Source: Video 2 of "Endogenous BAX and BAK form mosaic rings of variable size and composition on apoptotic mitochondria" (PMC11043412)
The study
The authors use live- and fixed-cell STED super-resolution microscopy in cultured human cells to examine how BAX and BAK, which permeabilise the mitochondrial outer membrane in apoptosis, are arranged there over time, and whether overexpressed and endogenous proteins behave alike.

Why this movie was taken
It is the BAK recording of a pair of live overexpression movies (the other shows BAX). A wild-type U-2 OS cell stably expresses the mitochondrial outer membrane marker GFP-OMP25 (blue, confocal) and was transiently transfected with Halo-BAK labelled with Atto590 (magenta, STED). Imaging in this series began 4-12 h after transfection, with the caspase inhibitor QVD-OPh (20 µM) present to keep apoptotic cells attached. Single merged panel. The printed clock runs from 00:00:00 to 00:41:40 over 26 frames, about 100 s apart if evenly spaced; zero is the start of the movie. Scale bar 2 µm.

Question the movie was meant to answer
How does the distribution of overexpressed BAK change over time in a cell undergoing apoptosis, and what happens to the shape of the mitochondria?

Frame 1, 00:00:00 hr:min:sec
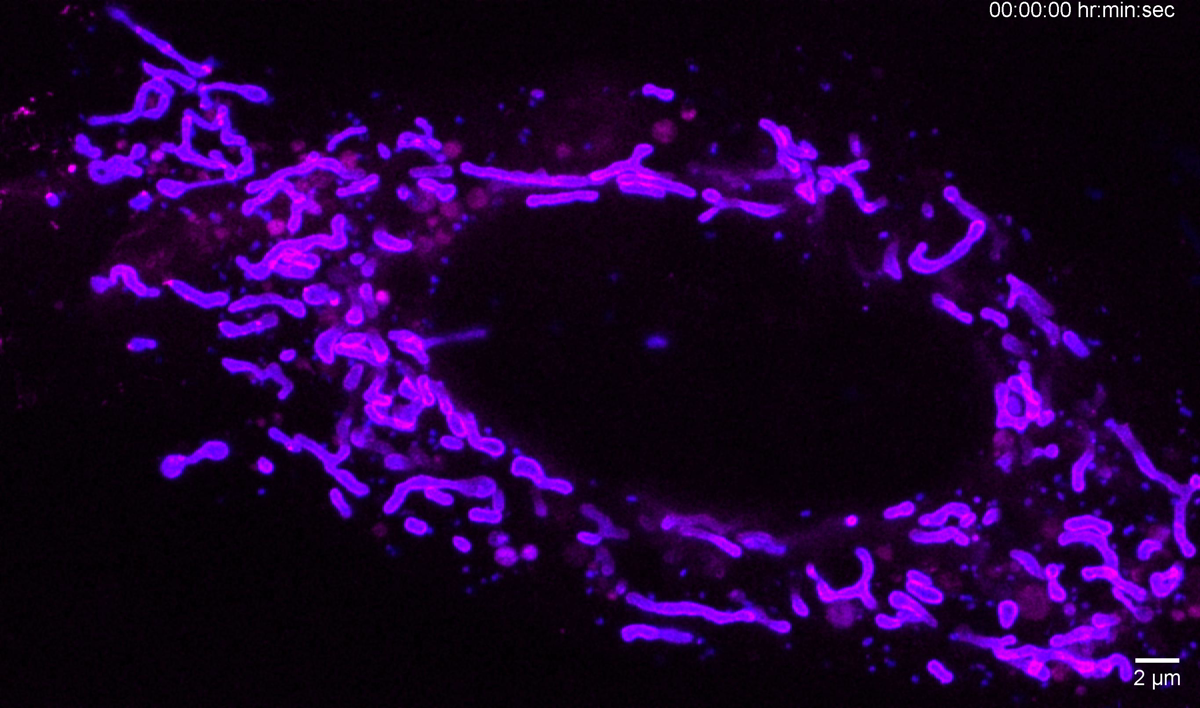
In this living U-2 OS cell, BAK is still spread over the surface of its mitochondria and has not gathered into the clusters expected of an activated pore-former. BAK is anchored in the mitochondrial outer membrane by a C-terminal tail. In healthy cells, anti-apoptotic relatives and VDACs are known to restrain it; once activated, it forms dimers and larger assemblies that permeabilise the membrane and release cytochrome c. Excess Halo-BAK probably strains that restraint here, while QVD-OPh blocks the caspases downstream, so the cell should stay attached as BAK acts.

STED resolves Halo-BAK as near-continuous rims along both sides of the mitochondria, following the outer membrane marked by GFP-OMP25, with only a few brighter spots, some of which may be overlapping membranes. The mitochondria around the unlabelled nucleus are mostly tubules, some branched or looped, alongside short pieces and a dumbbell-shaped one, so the network is partly divided but not collapsed into spheres. Small OMP25 puncta between them could be peroxisomes or mitochondria-derived vesicles, and the rounder, diffuse Halo-BAK bodies are possibly lysosomes holding dye or degraded protein.

Nothing here shows whether the membrane is already leaky. The movie will test whether BAK leaves this even distribution, and whether the tubules change shape as it does.

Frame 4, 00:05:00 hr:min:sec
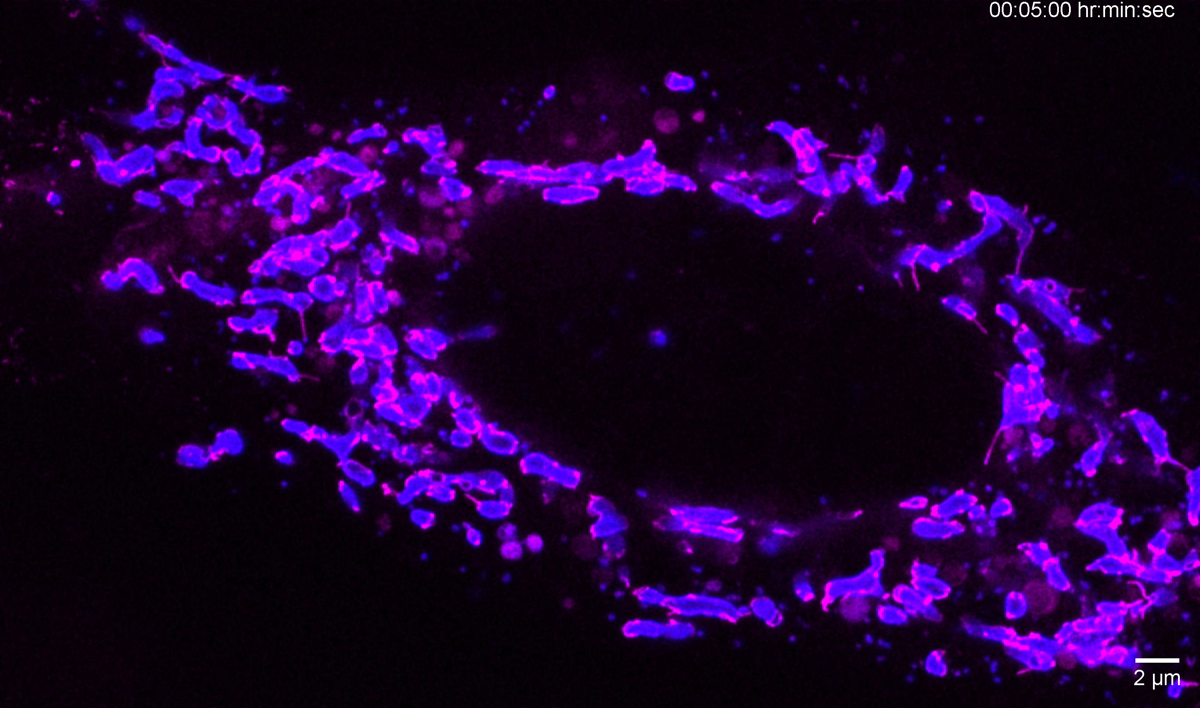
BAK has switched from its even distribution to a clustered one, as expected if it is now activated and oligomerising. By 1:40, Halo-BAK had gathered into bright spots at many mitochondrial tips and across the crowded region beside the nucleus, while several long tubules on the opposite side kept even rims. By 3:20 these too carried patches, as densely as the crowded side. Total Halo-BAK signal hardly changes meanwhile and the membrane between spots dims, which fits redistribution of protein already there. In biochemical tests activated BAK activates further BAK (PMC7181796), which could explain the fast spread, but no cytochrome c reporter shows when the membrane leaks.

The mitochondria shorten and thicken over the same minutes, with typical width rising by about a fifth, from roughly 0.8 to 1.0 µm, probably through swelling, recoil or cristae remodelling. A long tubule below the nucleus is split into a rod and a round piece by 5:00, probably by fission. At 1:40 a branched mitochondrion there briefly sends out a tail over 3 µm long, gone by 3:20; it carries OMP25 and BAK in nearly normal proportion, so pulling can draw out membrane before BAK is fully clustered. From 3:20 many put out different, BAK-rich threads up to about 2 µm long with little visible OMP25, perhaps outer membrane pulled by motors or curved by BAK. A few small BAK-lined rings with dark centres could be openings or simply folded membrane.

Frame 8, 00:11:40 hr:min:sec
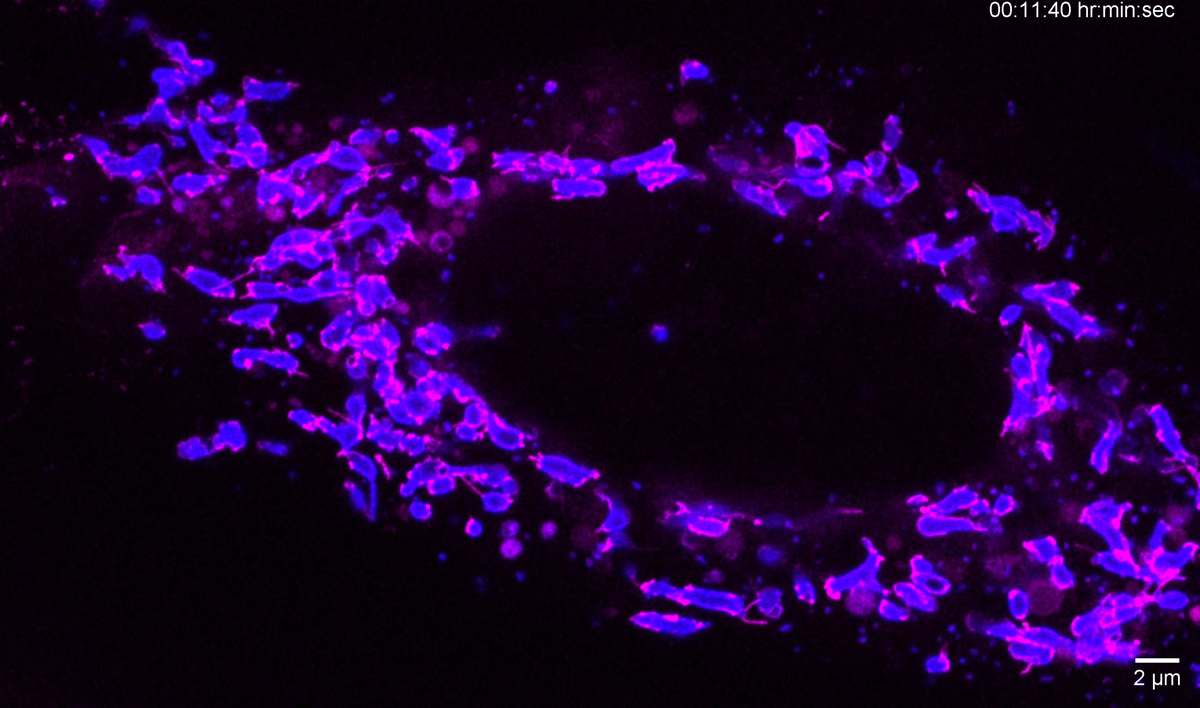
BAK activation has passed its fast phase. Halo-BAK stays concentrated in spots and short arcs at tips, edges and contacts between mitochondria, with weaker rims between them, so the clusters persist while the overall pattern changes far less than in the first minutes. Most of the BAK able to assemble has probably done so, although slower growth of the assemblies could go unseen.

The threads, by contrast, keep turning over. A long one beside the nucleus lasts through 6:40 but is gone by 8:20, when another briefly extends over the nuclear region; by 11:40 several run between neighbouring mitochondria on the crowded side. This favours motor pulling or membrane tension over a rigid BAK scaffold, though threads could also leave the focal plane.

Fragmentation continues slowly: a branched mitochondrion on the far side of the nucleus appears as two pieces by 11:40, probably through fission. Most others remain short, thick rods rather than spheres. Some show BAK-edged dark centres, still ambiguous between openings and curled tubules.

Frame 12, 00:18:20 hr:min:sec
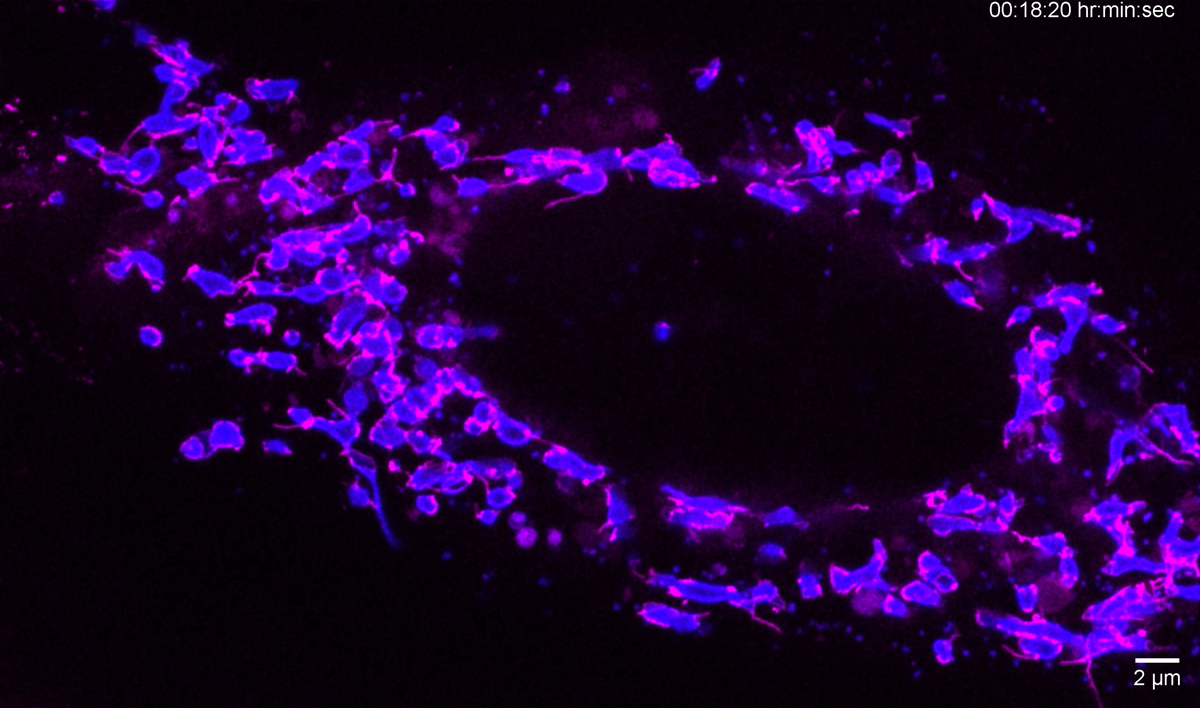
BAK clustering is now on a plateau, and the main activity is mechanical: the mitochondria keep drawing out thin BAK-rich threads while Halo-BAK stays in the same kinds of spots and arcs at tips and edges.

The threads appear more prominent. One shoots about 2 µm from a mitochondrion above the nucleus at 16:40 and is gone by 18:20, while others end the interval extending from mitochondria at the opposite end of the cell. One beside the nucleus stays visible through most of the interval, so their lifetimes vary widely. From 16:40 a BAK-rich strand spans the gap between two neighbouring mitochondria. It could be a membrane tether or a thread that merely overlaps its neighbour.

On the crowded side, one mitochondrion gradually lengthens a thin tail that carries OMP25 and little BAK. Motors probably pull this tail, which suggests that drawing out membrane does not require dense BAK.

Most bodies remain short, thick and often bent. One dark-centred mitochondrion lasts throughout, so that hole is not a momentary overlap, though it could still be a curled tubule.

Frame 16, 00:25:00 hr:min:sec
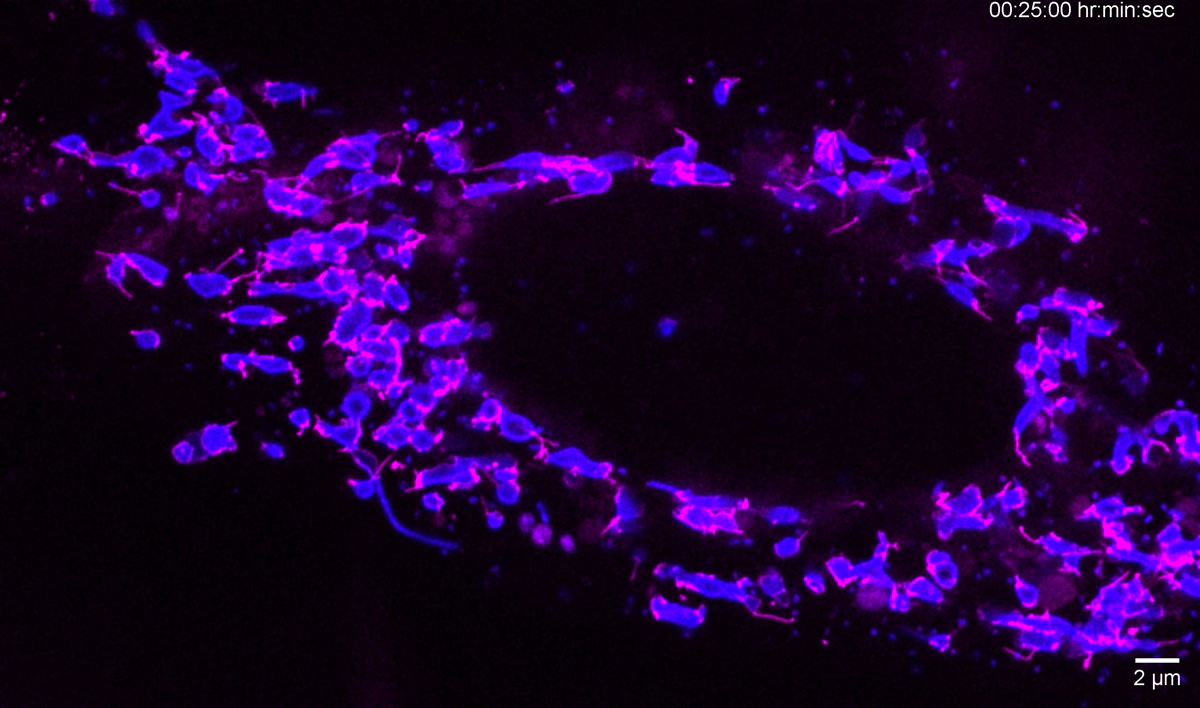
BAK assembly remains on its plateau while the mitochondrial membranes keep being stretched, joined and released. Halo-BAK still marks tips, edges and contacts, with no return to even rims or clear new wave of clustering.

The BAK-poor tail on the crowded side reaches farther and bends sharply by 20:00, when it is over 5 µm long, then largely holds that curve. It carries less than half the cell's usual BAK for its OMP25. This fits motor pulling along a microtubule, though no cytoskeleton is labelled. In contrast, a BAK-rich thread below the nucleus peaks at about 3 µm at 21:40 and is shorter by 23:20, while one on the far upper side, hanging from the tip of a dim mitochondrion, persists from 21:40 to 25:00.

There, the two pieces that had parted by 11:40 are joined again at 20:00. At the junction lies a dim chamber with an OMP25-marked wall; by 21:40 the connection looks narrow and BAK-rich, but at 23:20 and 25:00 the chamber, now round and about 1 µm across, still joins the two. A tether that never fully broke, contact or fusion could explain this, and the chamber could be a bulging outer membrane or a tightly curled mitochondrion. Beside it a small OMP25-marked ring persists through several frames. Most mitochondria remain short and irregular rather than uniformly spherical.

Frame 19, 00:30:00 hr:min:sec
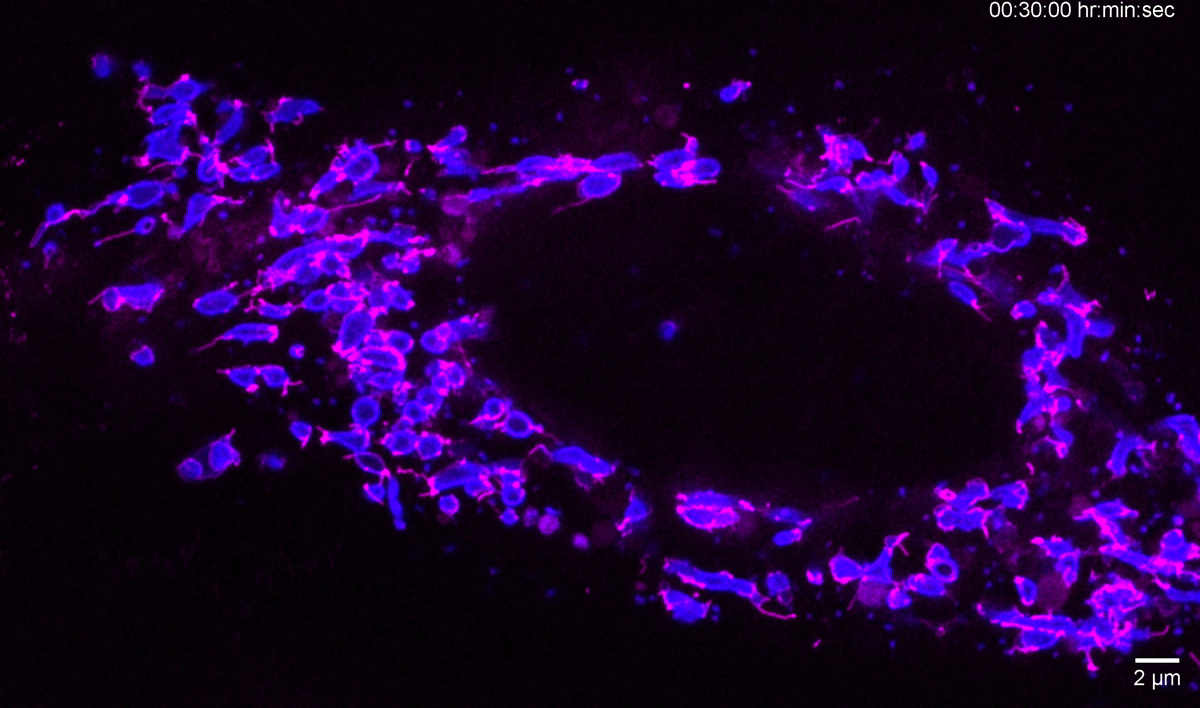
BAK stays clustered while the pull on the mitochondria gives way in one place and grows in another. The BAK-poor tail on the crowded side holds its curve through 26:40, but its base has by then narrowed to a BAK-rich neck. The tail then draws in to about 3 µm by 28:20 and is a thicker stub of about 2 µm by 30:00, hanging from its parent by that BAK-rich thread. Its total OMP25 stays nearly constant from 26:40 to 30:00 as its length halves, so its membrane was gathered into the stub rather than lost from focus; a motor or anchor probably let go and membrane tension pulled it in.

Toward the cell's outer edge, a mitochondrion is stretched into a narrow, kinked BAK-rich strand by 30:00. A small ring-shaped one keeps a straight thread that lengthens and swings, and another thread, about 3 µm long, runs toward neighbouring mitochondria from 26:40 onward. Not all threads turn over: the one on the far upper side, about 1.3 µm at 21:40, is still there and slightly longer, so BAK may stabilise some of them.

Several bodies now look rounder, with OMP25 outlining a dimmer interior. They have not become measurably wider since 18:20, and slow fading of the GFP signal also makes outlines stand out, so recoil explains the rounding better than fresh swelling. Halo-BAK still forms spots and arcs rather than even rims.

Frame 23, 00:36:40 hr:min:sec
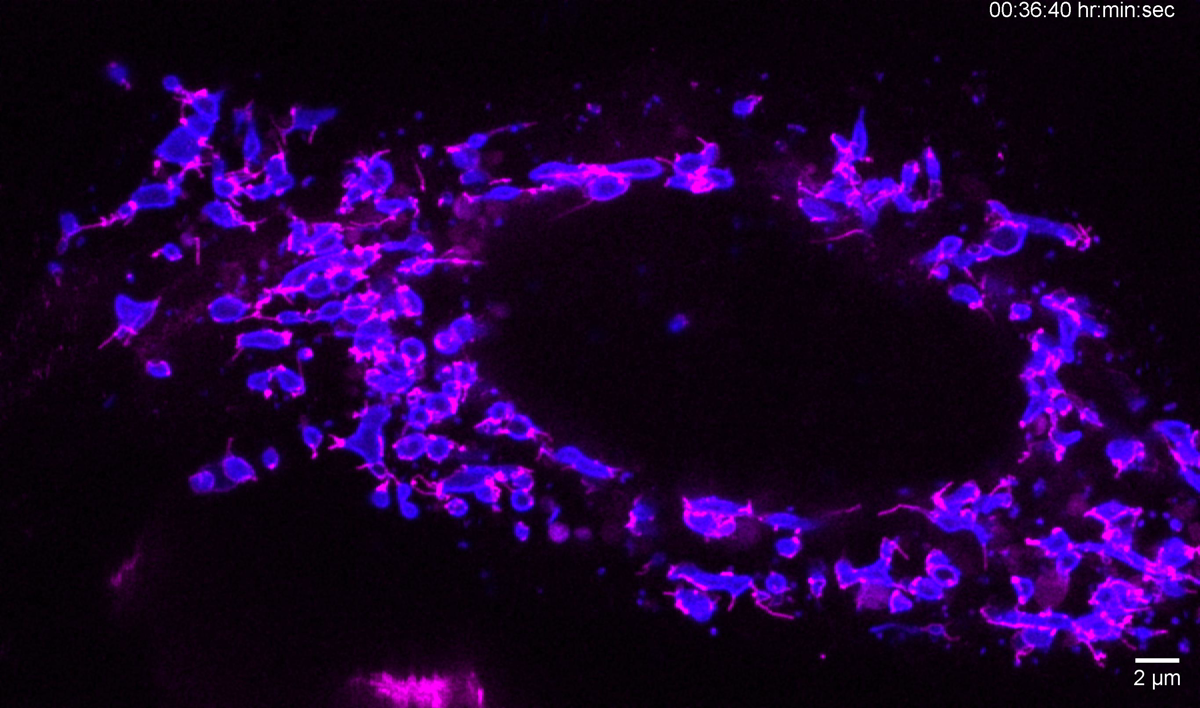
BAK assembly stays on its plateau, and mitochondrial shape still depends largely on local pulling. Halo-BAK keeps its spots and arcs on the mitochondria. The thread on the far upper side has kept lengthening, to about 2.4 µm, without moving away from the dim mitochondrion it hangs from. Slow, one-way growth differs from the quick extension and loss of other threads; BAK could still be adding to it, or more of it could be coming into focus.

A BAK-decorated mitochondrion on the crowded side extends a broad, OMP25-marked, BAK-poor tube by 33:20. It reaches roughly 3 µm by 35:00 and has gone by 36:40. Retraction, severing or loss of focus could explain that; this again shows that a protrusion need not be lined with dense BAK. A similar spike rises from the cluster across the nucleus.

Near the cell's outer edge, a rod becomes angular, with BAK-rich threads at its corners, as if pulled from several points. Toward the lower edge, a rounded mitochondrion meets a triangular neighbour and the two look like one body by 36:40. Fusion is possible, but tight contact or overlap would look alike. Several other bodies remain rounded with dim interiors but no wider than before, so they are losing elongation rather than visibly swelling further.

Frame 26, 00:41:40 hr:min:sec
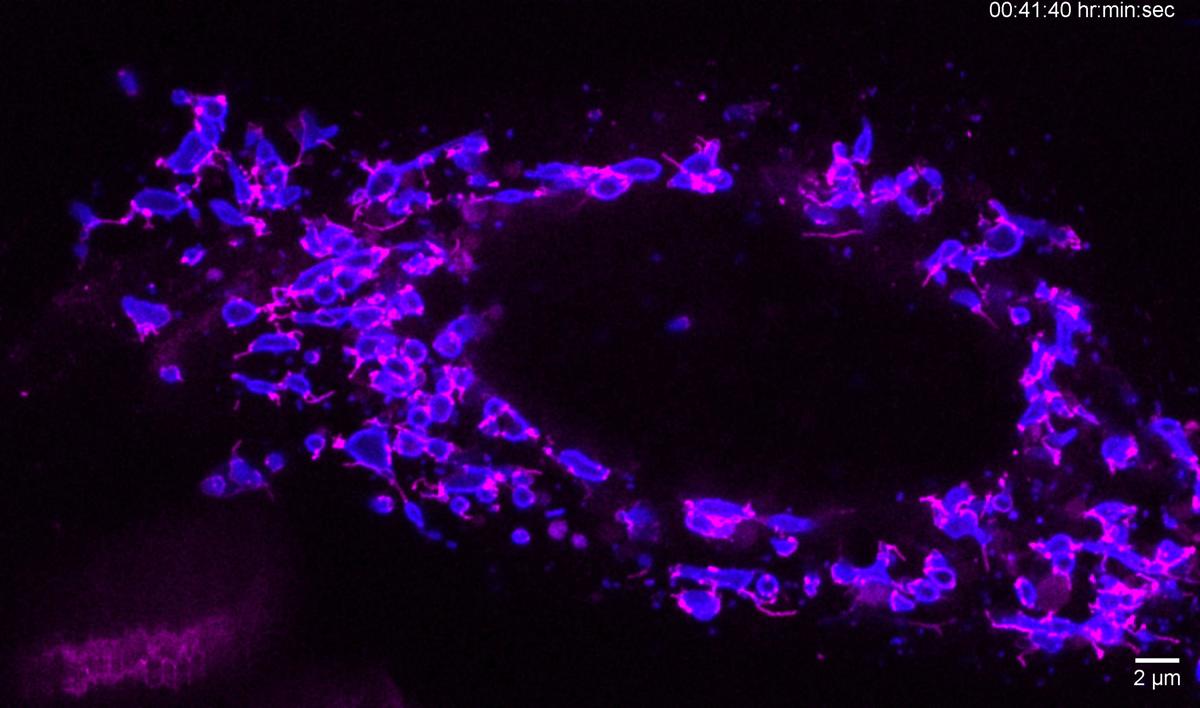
BAK ends the movie still clustered, while pulling keeps reshaping the mitochondria, now mostly short bodies. Halo-BAK remains in spots, arcs and threads rather than returning to even rims, so clustering arose within minutes and then stayed stable for over half an hour. The thread on the far upper side is still there after 20 minutes and has grown to about 2.8 µm.

On the crowded side, a BAK-poor, OMP25-marked tube joins the row above the nucleus at 38:20 and is gone by 40:00. The mitochondrion that had sent out and lost a tube between 33:20 and 36:40 then extends a second one, about 3 µm long, in much the same direction, and by 41:40 it meets a BAK-decorated neighbour. The stub left by the long curved tail also puts out a BAK-poor tail again at 38:20 and 40:00, which is shorter and beaded by 41:40. Repeated extension from the same mitochondria fits motors re-engaging persistent tracks, probably microtubules; fusion at the contact is unproven. A bent, two-lobed mitochondrion opens out with BAK-rich threads at its ends, as if pulled both ways, while a thread below the nucleus shortens.

Across the nucleus, the tips of upright mitochondria in a U-shaped group close into a ring by 41:40, so a dark centre need not be a membrane opening. Membrane leakage remains untested here.

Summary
BAK sits in the mitochondrial outer membrane, where it is normally restrained; once activated, it is known to oligomerise and permeabilise that membrane. At 0:00 this cell carries Halo-BAK as near-continuous rims on mostly tubular mitochondria. By 1:40 BAK gathers at tips and beside the nucleus, and by 3:20 the tubules on the far side carry patches too. Total BAK signal stays steady, so redistribution of protein already in the membrane is the likely source, perhaps spread by active BAK activating more BAK (PMC7181796).

Over the same minutes the mitochondria shorten, thicken by about a fifth and put out BAK-rich threads. Clustering largely reaches a plateau by 5:00 to 11:40, and BAK stays in spots, arcs and threads until 41:40. Afterwards the membranes mainly change mechanically: threads and tubes extend, bend and retract, probably through motors and membrane tension. Late on, more bodies become rounded, but without measurable further widening, so recoil and loss of elongation explain this better than late swelling; fading GFP also sharpens the dim interiors. With caspases inhibited, the cell remains attached throughout. Cytochrome c release was not measured.

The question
Overexpressed BAK moves from an even distribution along the outer membrane to bright spots, arcs and thin threads at mitochondrial tips, edges and contacts. The switch takes minutes (0:00 against 1:40 to 5:00) and does not reverse (11:40 to 41:40). The mitochondria change from tubules into short, thick, angular or rounded bodies, many bearing protrusions, without all becoming spheres.

The movie answers clearly for the overall redistribution and shape change in this cell. It answers only partly for apoptosis: no reporter times membrane leakage, 100 s intervals blur the onset, and rings or arcs cannot be confirmed as pores. In cells with a release reporter, overexpressed BAK foci reached a stable size a few minutes after permeabilisation, whereas BAX foci took about 30 min to reach the same size (PMC8901441). The early plateau here matches that BAK pattern, so leakage probably falls near the start of this movie. One cell cannot show whether endogenous BAK behaves alike.

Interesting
First, the BAK-rich threads show little OMP25 (3:20 to 41:40). Most come and go, but one hanging from a dim mitochondrion grows steadily from about 1.3 µm at 21:40 to 2.8 µm at 41:40. BAK may form or stabilise highly curved membrane, but confocal OMP25 could miss so thin a structure. The threads are clear; BAK's role is uncertain. Two-colour STED with a second outer-membrane marker, or correlative electron microscopy, would test it, as would oligomerisation-defective BAK.

Second, a tail drawn out at 1:40 carries BAK in nearly normal proportion to OMP25, whereas tubes drawn out after clustering carry about 40 to 60% of it. The longest, about 5 µm at 25:00, recoils into a stub by 30:00 with its OMP25 conserved, and extends again at 38:20. BAK may be held back in clusters while motors pull. Kinesin KIF5B pulls such tubules in healthy cells (PMC7478960), and pulling can draw out outer membrane without matrix (PMC10998583). I am confident of the tubes and their low BAK, less of the cause. Labelling microtubules and matrix, then depolymerising microtubules or inhibiting kinesin, would help.

Third, clustering begins within 100 s of the first frame and appears beside the nucleus before the far side: at 1:40 bright spots cover more than twice the share of mitochondrial area there, and by 3:20 the two are equal. It could be a spreading activation wave, or STED light could have triggered it. Both are guesses; faster imaging, lower light doses and unexposed neighbouring cells would separate them.

